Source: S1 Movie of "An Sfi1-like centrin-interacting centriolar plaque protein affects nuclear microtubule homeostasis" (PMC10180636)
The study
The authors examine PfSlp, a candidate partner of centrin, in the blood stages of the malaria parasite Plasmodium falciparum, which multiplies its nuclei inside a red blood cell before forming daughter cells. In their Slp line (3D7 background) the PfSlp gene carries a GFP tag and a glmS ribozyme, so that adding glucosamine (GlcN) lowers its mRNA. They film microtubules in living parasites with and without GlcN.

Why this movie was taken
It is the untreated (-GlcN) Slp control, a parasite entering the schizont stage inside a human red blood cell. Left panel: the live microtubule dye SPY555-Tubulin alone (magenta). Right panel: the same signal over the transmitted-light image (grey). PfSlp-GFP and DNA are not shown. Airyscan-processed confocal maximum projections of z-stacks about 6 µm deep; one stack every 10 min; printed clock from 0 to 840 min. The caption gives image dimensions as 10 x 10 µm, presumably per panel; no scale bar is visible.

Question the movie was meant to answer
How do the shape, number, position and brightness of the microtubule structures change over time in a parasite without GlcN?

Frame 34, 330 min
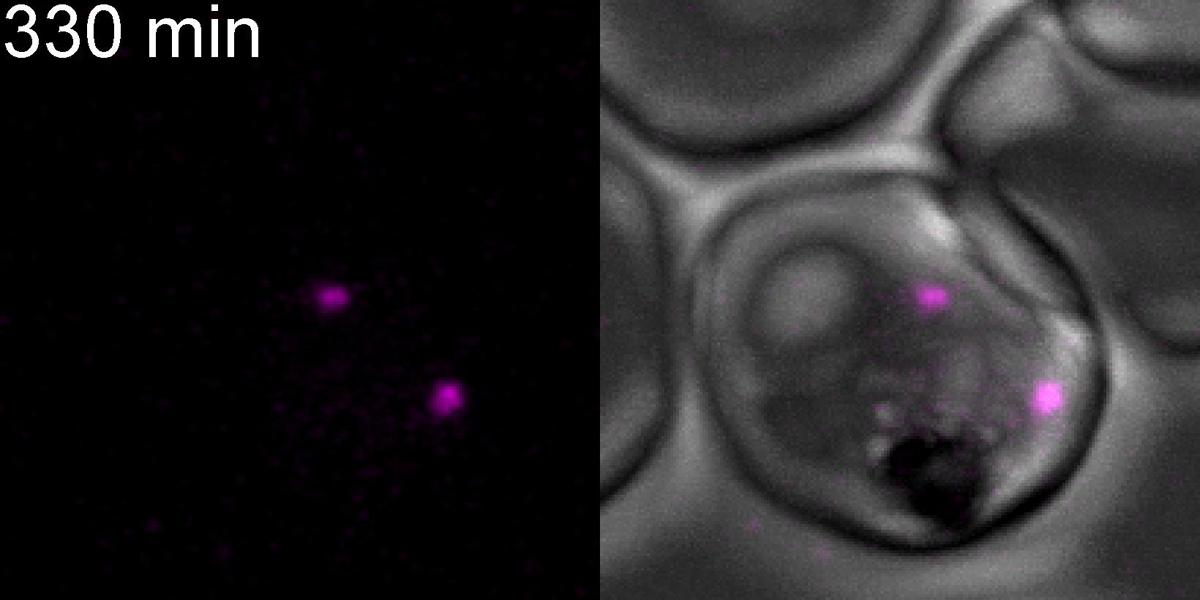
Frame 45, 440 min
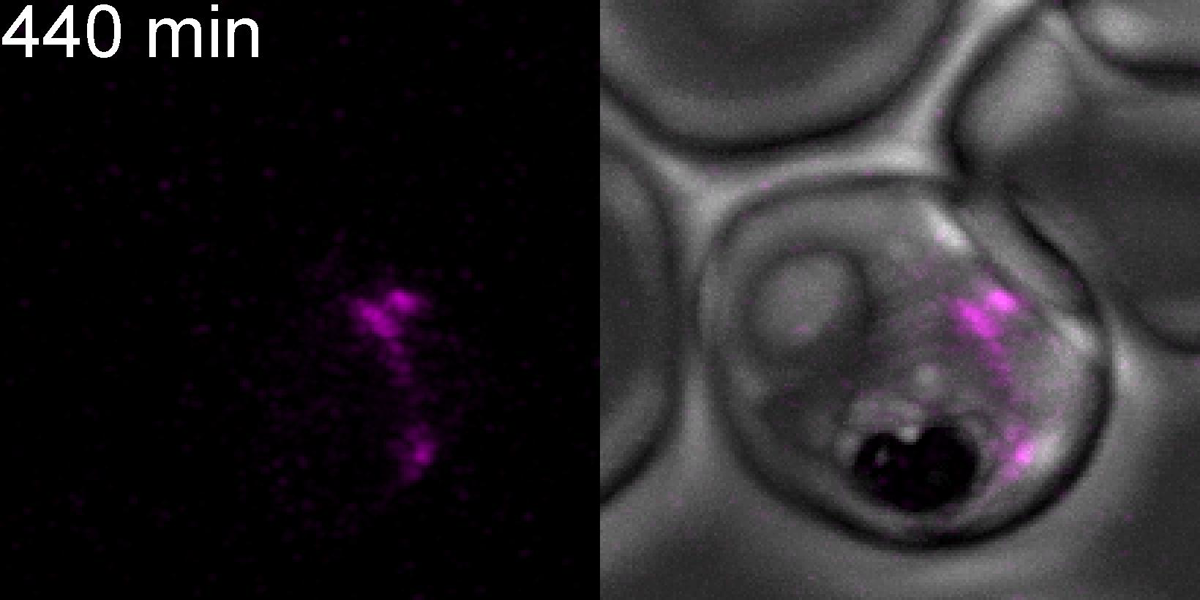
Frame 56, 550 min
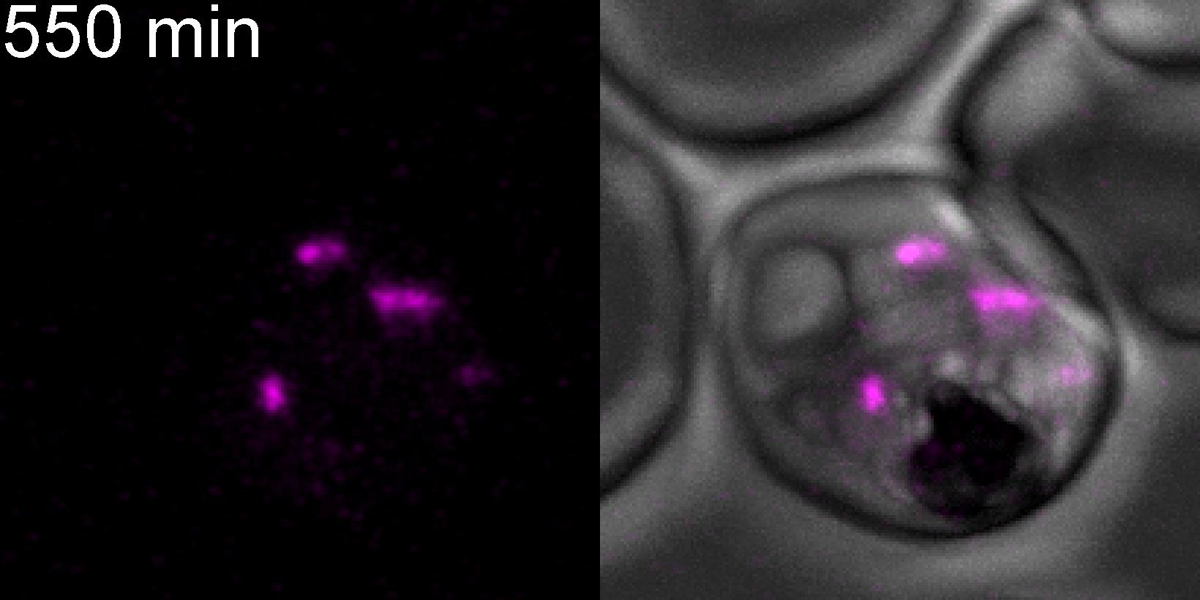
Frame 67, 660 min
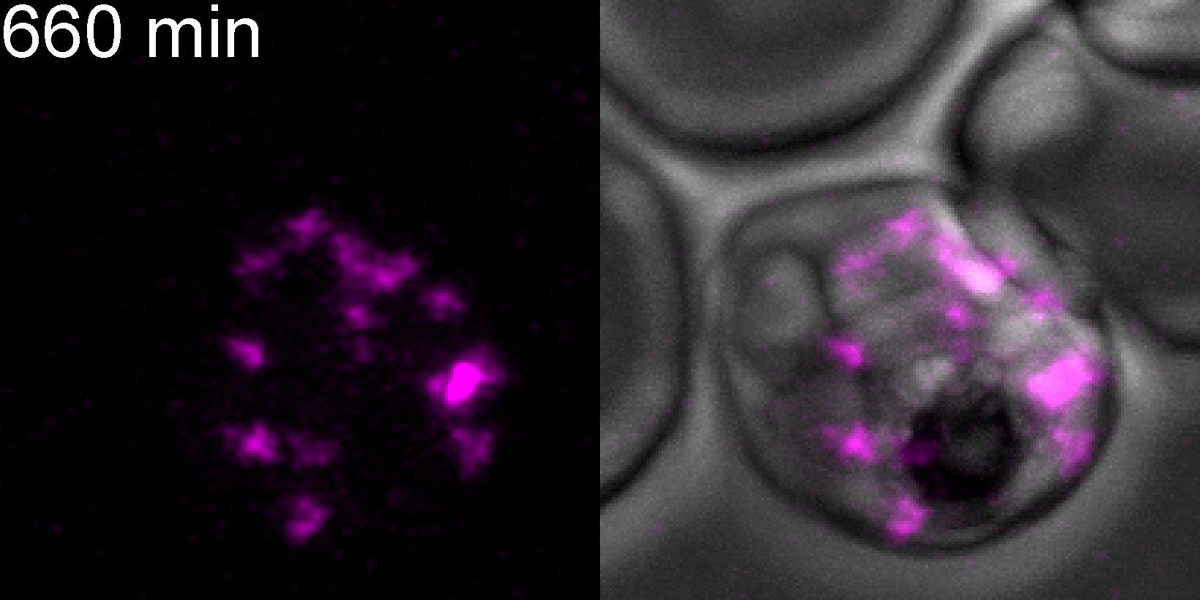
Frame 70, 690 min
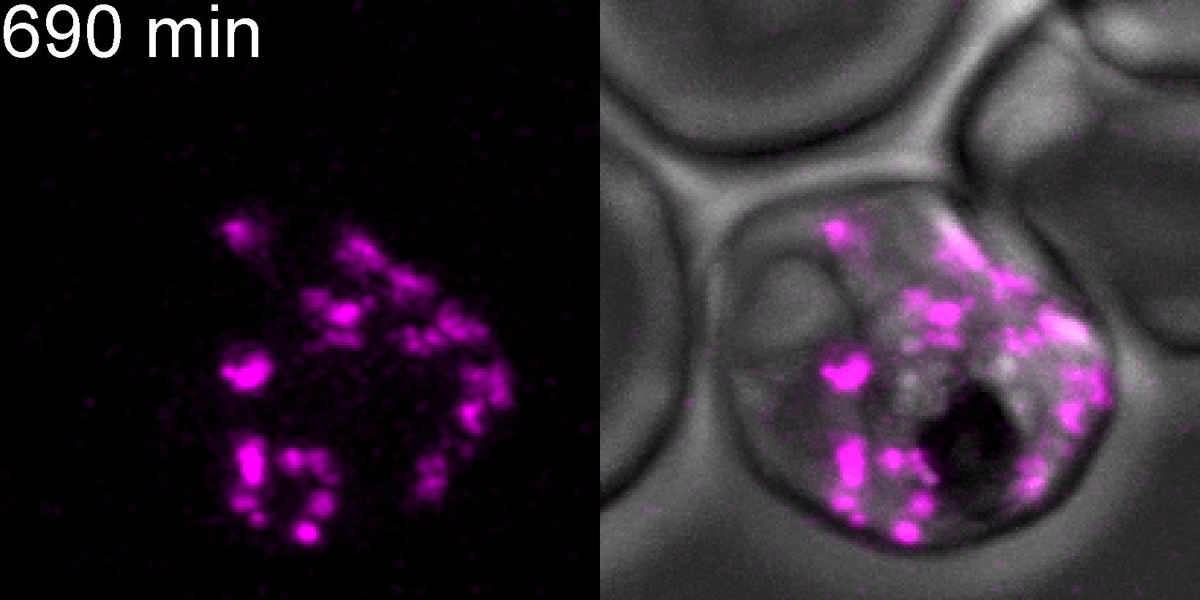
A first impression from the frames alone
Round-three timing may follow neighbourhood rather than sisterhood, because the second-round spindles appear to cross. Seen: at 440 min a faint strand runs from the upper clumps to a focus beside the hemozoin. At 450 min a bundle running in a different direction joins two brighter foci, while two dimmer foci lie apart, one near each end of the parasite. By 480 min the two structures nearer the hemozoin are denser, and they open by 520 min; the upper two open at about 550 min. Inference: one elongating spindle may throw a daughter past the other nucleus, so that each early and late pair mixes families. Pair timing would then be set by local cytoplasm or by a split between sisters. Established: nuclei in one schizont are asynchronous despite shared cytoplasm. Kinship is uncertain because of projection and 10-min sampling.

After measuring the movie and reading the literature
Early and late nuclear pairs are probably sisters
In one malaria parasite the two nuclei that divide first in the third round are more likely daughters of the nucleus that divided first in the second round than a mix of two families, so this movie gives no good reason to think that neighbourhood rather than family sets the timing.

The tests that would settle this, 3D lineages every minute or two in many parasites, cannot be run here, and matching foci by position alone came out against my reading at two of three steps. My conclusion is therefore limited to one parasite and is held at about two in three.

The first reader saw two nuclei divide early and two late in the third round, and proposed that each pair mixes families because the second-round spindles cross.

The timing is real. In the second round the lower spindle loses its compact form at 420 min and the upper at 440; in the third round the two foci nearer the hemozoin have opened by 520 and the upper two at 550-560. The 450 min bundle joining the brighter foci is well above random paths; the 440 strand is marginal.

Kinship turns on 460 and 470 min. Two foci are then compact and brightening, while two are frayed like poles still leaving anaphase. At 470 a strand leaves the upper frayed focus, stays about 0.4 µm to one side of the compact inner ball, and reaches the other frayed focus. On that reading the late pair are daughters of the nucleus that divided late, and the early pair daughters of the one that divided early. A daughter may have been carried up beside the other spindle at 440-450, yet its timing still goes with its sister.

Evidence against: every focus moves about a micrometre between 450 and 460, where position favours crossed families; between 460 and 470 it favours exchanging two foci. No strand joins the supposed late sisters above background at 460, and the 470 strand fades near its far end. A cruder line fit led to the compact ball; I rejected it because it followed the ball's own light. Bright foci saturate.

Of four other movies only S4 could be followed. Its right nucleus divides at 420 min, its left at 430; the presumed right daughters open at 580 and 620, the others at about 650-660. The closest neighbours, about 0.7 µm apart, fall into different groups. But the presumed early sisters differ by 40 min, and two foci are unresolved at 440-450. So two of two traceable parasites are best read sister-wise, with kinship partly inferred in both.

The source paper states asynchrony and plots spindle durations (Fig 4) but I found no family tracing there. Binder et al. (PMC13408688) already tracked lineages in 55 cells, found family correlations that inheritance alone does not explain, and supported a shared limiting resource. The cause is untested here, and a simple lag would do: an earlier-born pair divides earlier. The case is ordinary.

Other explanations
1. Crossed families, with timing by neighbourhood or a split between sisters (about 20-25%). For: C lies 0.69 µm from A at 450; position-only linking leans this way at 450-470. Against: it needs the 470 strand to end at compact R, whereas the ridge passes 0.4 µm to one side and continues towards T. In S4 (0 of 1) the closest spindles, about 0.7 µm apart at 550 min, open at 620 and about 650-660, while the early openers (580 and 620) are best read as sisters. 
2. Projection overlap, with the strand belonging to neither pair as drawn (about 10%). For: maximum projections of 6 µm; weak residual near T. Against: frayed microtubules at both ends; pole separation 2.07 µm at 450 and 2.6 µm at 470, as for one elongating spindle (but 1.73 µm at 460). 
3. Local cytoplasm or hemozoin position acting independently of kinship: not separable from chance with one parasite; no positive evidence.

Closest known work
Nearest, opened: PMC13408688 (Binder et al., Nat Commun 2026; passages). It tracks P. falciparum lineages by PCNA1 (55 cells), finds correlated sister S-phases and other family correlations, rules out inheritance alone, supports competition for a shared replication resource, and argues nuclei are too close for effective cytoplasmic compartments. Same: family versus shared cytoplasm as the source of timing. Different: DNA replication rather than spindles, and many cells. Left as new: only a spindle-based anecdote from one parasite (and a second with partly inferred kinship); no new principle. 
PMC9255763 (opened): some nuclei stop replicating while adjacent ones continue; no spindle kinship in the passages read. 
PMC10723702 (opened): live nuclear counts; separating nuclei after two rounds was challenging. 
Klaus et al. 2022, PMC8967237: not available; known here only from its title in a reference list. 
PMC10470535: search result only; asynchrony and early spindles.

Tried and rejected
Minimal-path brightness between all focus pairs: clear for A-B at 450, marginal at 440, not decisive at 460 or 470. Column-wise ridge line fit at 470: it placed the line 3.4 px from R and 22 px from T, which is against my reading; rejected because the search band followed the ball and stray points, as its listed points show. Replaced, after seeing that failure, by profiles perpendicular to the strand. Sector brightness around R is raised below and left of it (57-74 against 18-35 above), but another compact ball, R at 490, also has raised sectors (up to 105), so this alone proves little. Position-only matching favours crossed or exchanged identities at 450-460 and 460-470. S2 is too noisy. Fourth-round lineages were not attempted.

